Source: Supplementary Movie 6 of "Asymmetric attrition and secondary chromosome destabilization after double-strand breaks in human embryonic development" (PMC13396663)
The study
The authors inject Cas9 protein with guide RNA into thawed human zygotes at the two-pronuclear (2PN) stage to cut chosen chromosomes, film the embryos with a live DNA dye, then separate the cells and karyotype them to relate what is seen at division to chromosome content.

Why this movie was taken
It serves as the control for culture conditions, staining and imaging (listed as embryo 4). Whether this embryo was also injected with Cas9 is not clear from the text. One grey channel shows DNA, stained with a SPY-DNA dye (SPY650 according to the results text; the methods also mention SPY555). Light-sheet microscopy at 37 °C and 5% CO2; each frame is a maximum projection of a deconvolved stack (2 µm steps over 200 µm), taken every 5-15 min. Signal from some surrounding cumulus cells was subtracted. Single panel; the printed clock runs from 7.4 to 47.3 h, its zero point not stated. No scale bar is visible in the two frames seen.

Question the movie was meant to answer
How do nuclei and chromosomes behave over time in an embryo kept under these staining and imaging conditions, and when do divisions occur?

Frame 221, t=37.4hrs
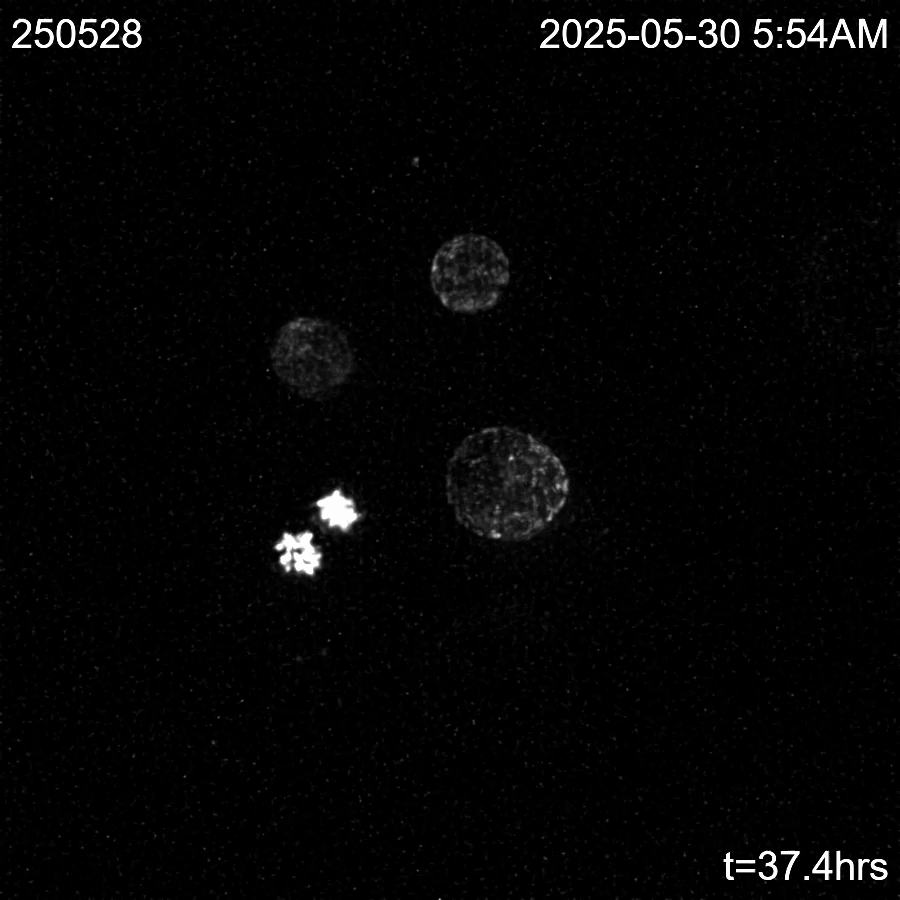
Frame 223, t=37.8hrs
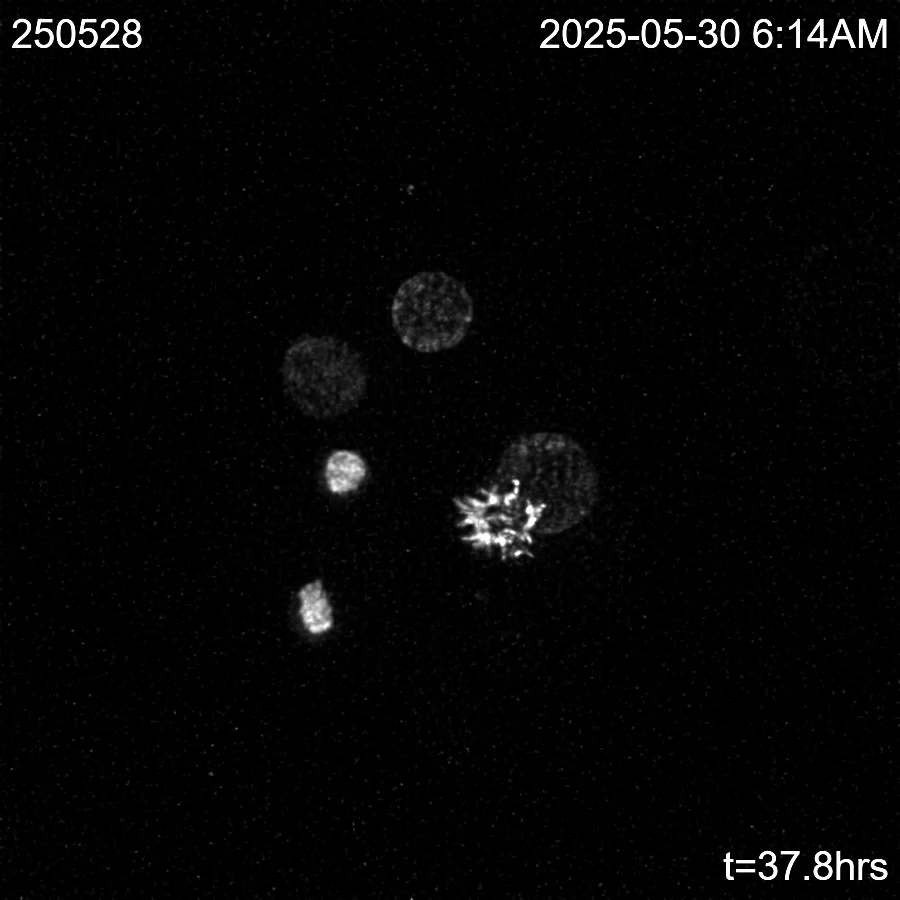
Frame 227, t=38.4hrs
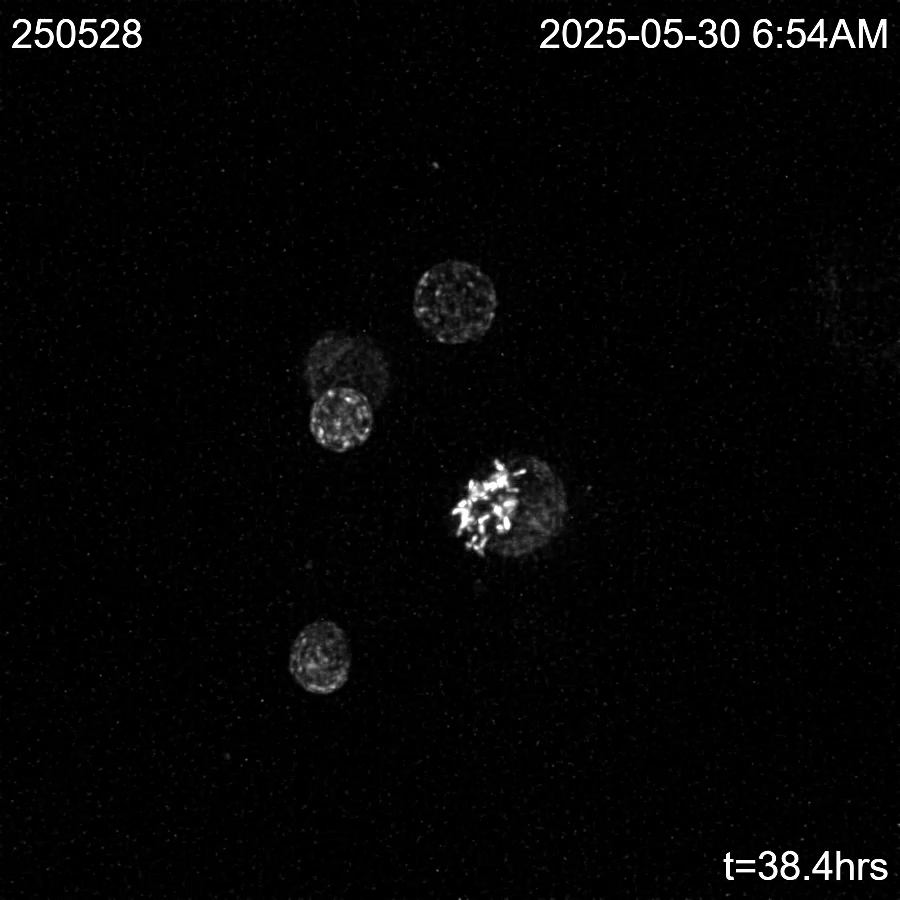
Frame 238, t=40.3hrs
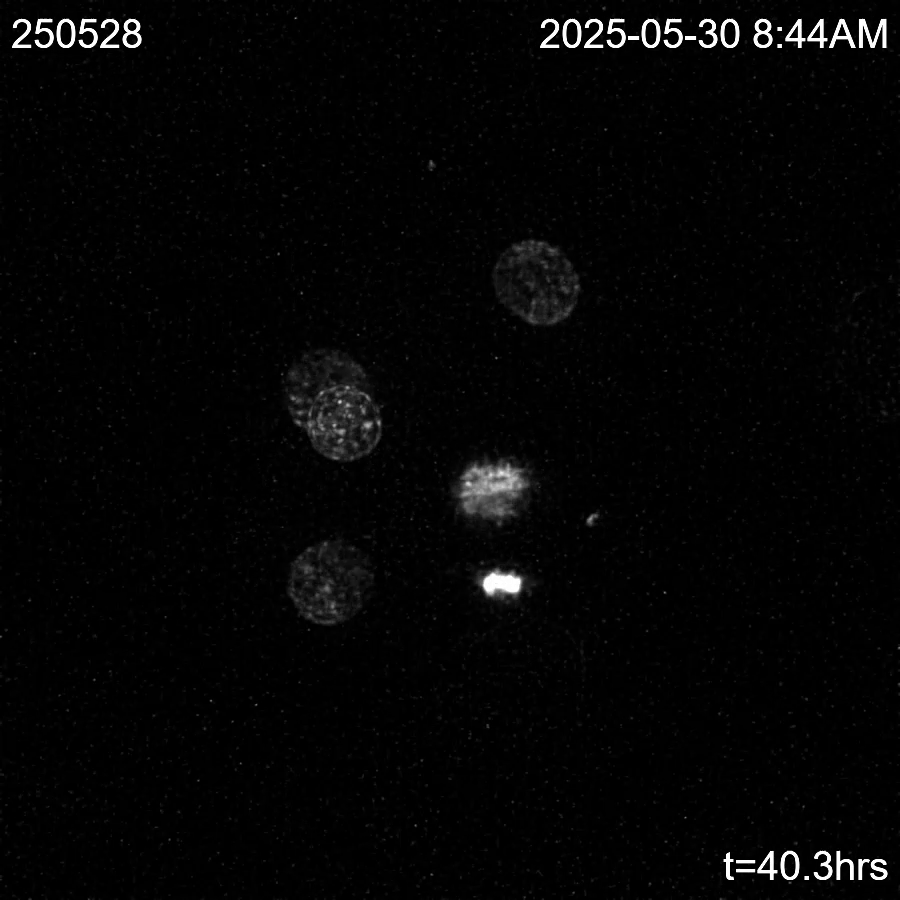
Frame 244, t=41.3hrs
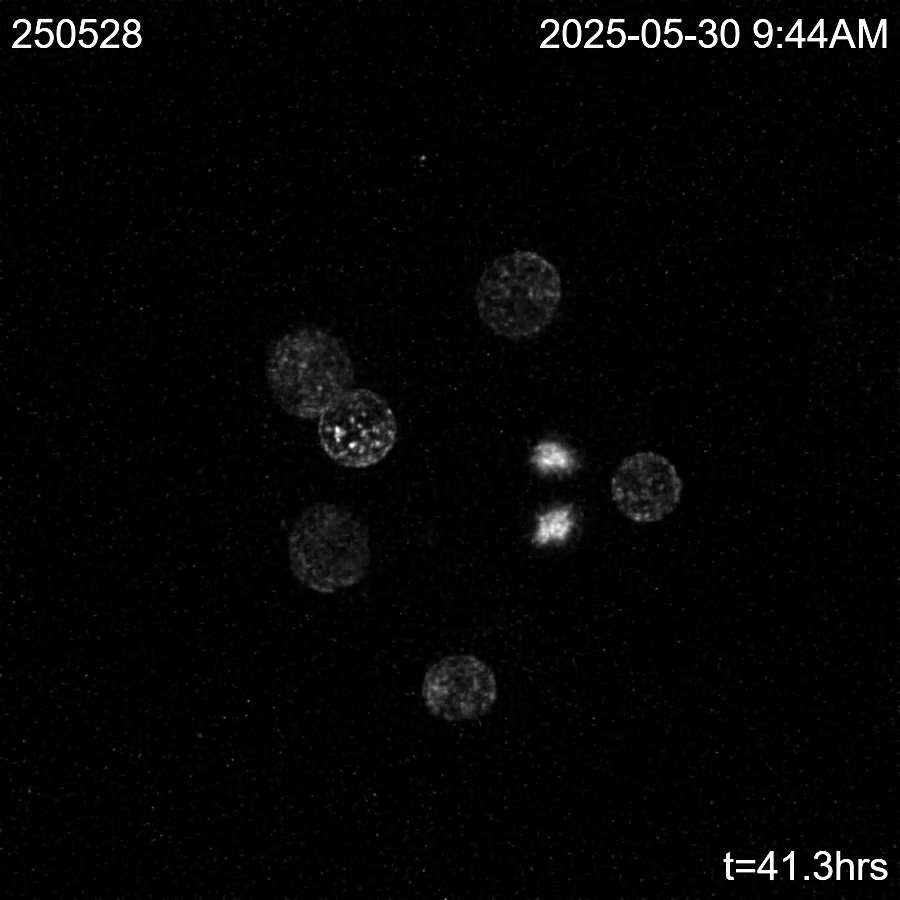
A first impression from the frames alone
A chromosome-like DNA rod off the spindle ends up against a third-cell daughter nucleus. Seen: at 39.1-39.3 h a thin strand lies well away from the chromosome masses. It is a bent thick rod at 40.3 h, a compact or doubled spot at 40.4 h, and fades by 40.6 h as the third cell's sets decondense. By 41.3 h one third-cell daughter nucleus has moved into that neighbourhood. At 41.4 h a small paired protrusion sits on that nucleus's edge; the rod cannot be followed afterwards. Inference: an unaligned chromosome or fragment may have stayed off the plate, decondensed with its cell, and joined or adjoined the daughter nucleus as a bud. That would be notable in an embryo listed as normal, because joining the correct daughter could be invisible to a karyotype. Caveat: the rod first appears in the same frames in which the third cell's chromosomes drop out, so a shifted imaged volume or subtraction mask could have revealed debris or an object already present.

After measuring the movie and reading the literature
Stray chromosome in a human embryo called normal
In one human embryo shown as the healthy control, a single chromosome-sized rod of DNA lies off the spindle during the third round of divisions; its timing fits the fourth cell somewhat better than the third, and it is not seen to join the neighbouring nucleus.

The tests that would settle this, membrane or depth data, unprojected stacks and the cells' karyotypes, could not be run. What follows concerns one rod in one embryo.

At the third round of divisions in this control embryo, a piece of DNA lies well away from the dividing chromosomes. It is real: visible in 13 of 13 frames (231-243), at 37 to 126 standard deviations above empty field up to frame 239. Its summed signal is about 2.3% of a full metaphase set, close to the 2.2% expected for one average duplicated chromosome, though projected 8-bit images make that approximate.

The first reader tied it to the third cell. That cell's chromosomes were already condensed when they came into view at frame 222. The stray DNA goes from weak foci (229-230) to a thin 7.7 um thread (231) to a short rod of about 4 um (232) as the fourth nucleus passes from prophase to condensed chromosomes. It is still compact in frames 241-243, with third-cell nuclei in interphase and the fourth cell in metaphase, and is weak by frame 246, as the fourth cell's sets decondense. I therefore favour an unaligned chromosome of the fourth cell, at about even odds.

Three measurements go against me. The rod dims sharply at frame 240, just as third-cell nuclei re-form. It then recovers only to 4.5-5.9 thousand units, against a mean of 8.0 before. And the third cell's plate vanishes from the recording in 231-232, so a change of volume or mask could have shaped the apparent onset, although the rod stays sharp once the plate returns. Micronuclear origin is a guess: none could be traced.

The bud on the third-cell daughter nucleus is seen in frame 245 only. In 246 that edge is clean and a faint spot lies 7-8 um outside it. Overlap in projection is the simplest reading; joining is not supported. The rod is unseen in 244, so identity across that gap is inferred.

By eye, Movie 4 shows similar off-spindle fragments at this division, and Movie 3 small specks; my attempt to measure the Movie 4 case failed. The paper illustrates such bodies in Fig. 4 and Supplementary Fig. 6A and describes micronuclei passing through divisions, but calls Movie 6 normal and without aneuploidies. The nearest other result, in human blastocysts, is micronuclei that stay apart through M phase and are inherited passively. What is left as new is one instance in the embryo used as the normal control. Whether its karyotypes hide a gain or loss is untested.

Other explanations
1. Unaligned chromosome of the THIRD cell, as first proposed (about 0.25). For: f240 dip, lower signal afterwards, nearness to a third-cell daughter, onset possibly hidden before f231. Against: compact rod in f241-243 while third-cell nuclei were in interphase; thread-to-rod change timed with the fourth nucleus. If this holds, joining its daughter nucleus is a sub-case (about 0.05 overall): a protrusion in 1 frame (f245), but a clean edge and detached spot at f246; projection overlap explains it.
2. Chromatin in an anucleate fragment or polar body (about 0.17). Not excluded without a membrane label. Another faint compact body is nearby (f222-236 at about 460,590; one at f247-263 at about 640,575). Against: thread-to-rod change timed with a nucleus.
3. Debris, sperm head, subtraction or stack-shift artefact (about 0.08). For: third-cell drop-out at f231. Against: 37-126 SD, changing thickness, continuous track in 13 frames, precursor foci.

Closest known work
Nearest: PMC7618924 (opened, passages): live light-sheet imaging of human blastocysts; micronuclei stay apart from chromosomes throughout M phase and are mostly passively inherited (89% did not fuse in interphase; 11% reintegrated). Same behaviour; later stage, different label. Left as new: only one instance at the third cleavage, in an embryo presented as a normal control.
PMC13396663 (source, opened): same stage and microscope, off-spindle fragments and micronuclei in other embryos.
PMC9643329 (opened, passages): live human first and second mitoses with lagging chromosomes and micronuclei; later mitoses left to future work.
PMC10875028 (opened, passages): review; micronuclei persist, fuse or relocate.
PMC6051344 (abstract only): chromatids from micronuclei mostly fail to build a proper kinetochore and align.

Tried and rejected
Pure stack-shift artefact: disfavoured, the rod persists when the third cell returns. Steady fading at f240: rejected. Attachment to the daughter nucleus: not seen beyond f245. Tracing a micronucleus back to the four-cell stage: failed. One two-cell blastomere had a main nucleus, a smaller nucleus and a micronucleus (f95-106), but its chromosomes gathered by f108 and no link to the rod was shown. Fourth-nucleus prophase texture score was uninformative because the third cell's chromosomes overlap it. Movie 4 fragment measurement failed: tracker caught the main nucleus, fixed-position z only 3-6 with a poor background box; that comparison is by eye.

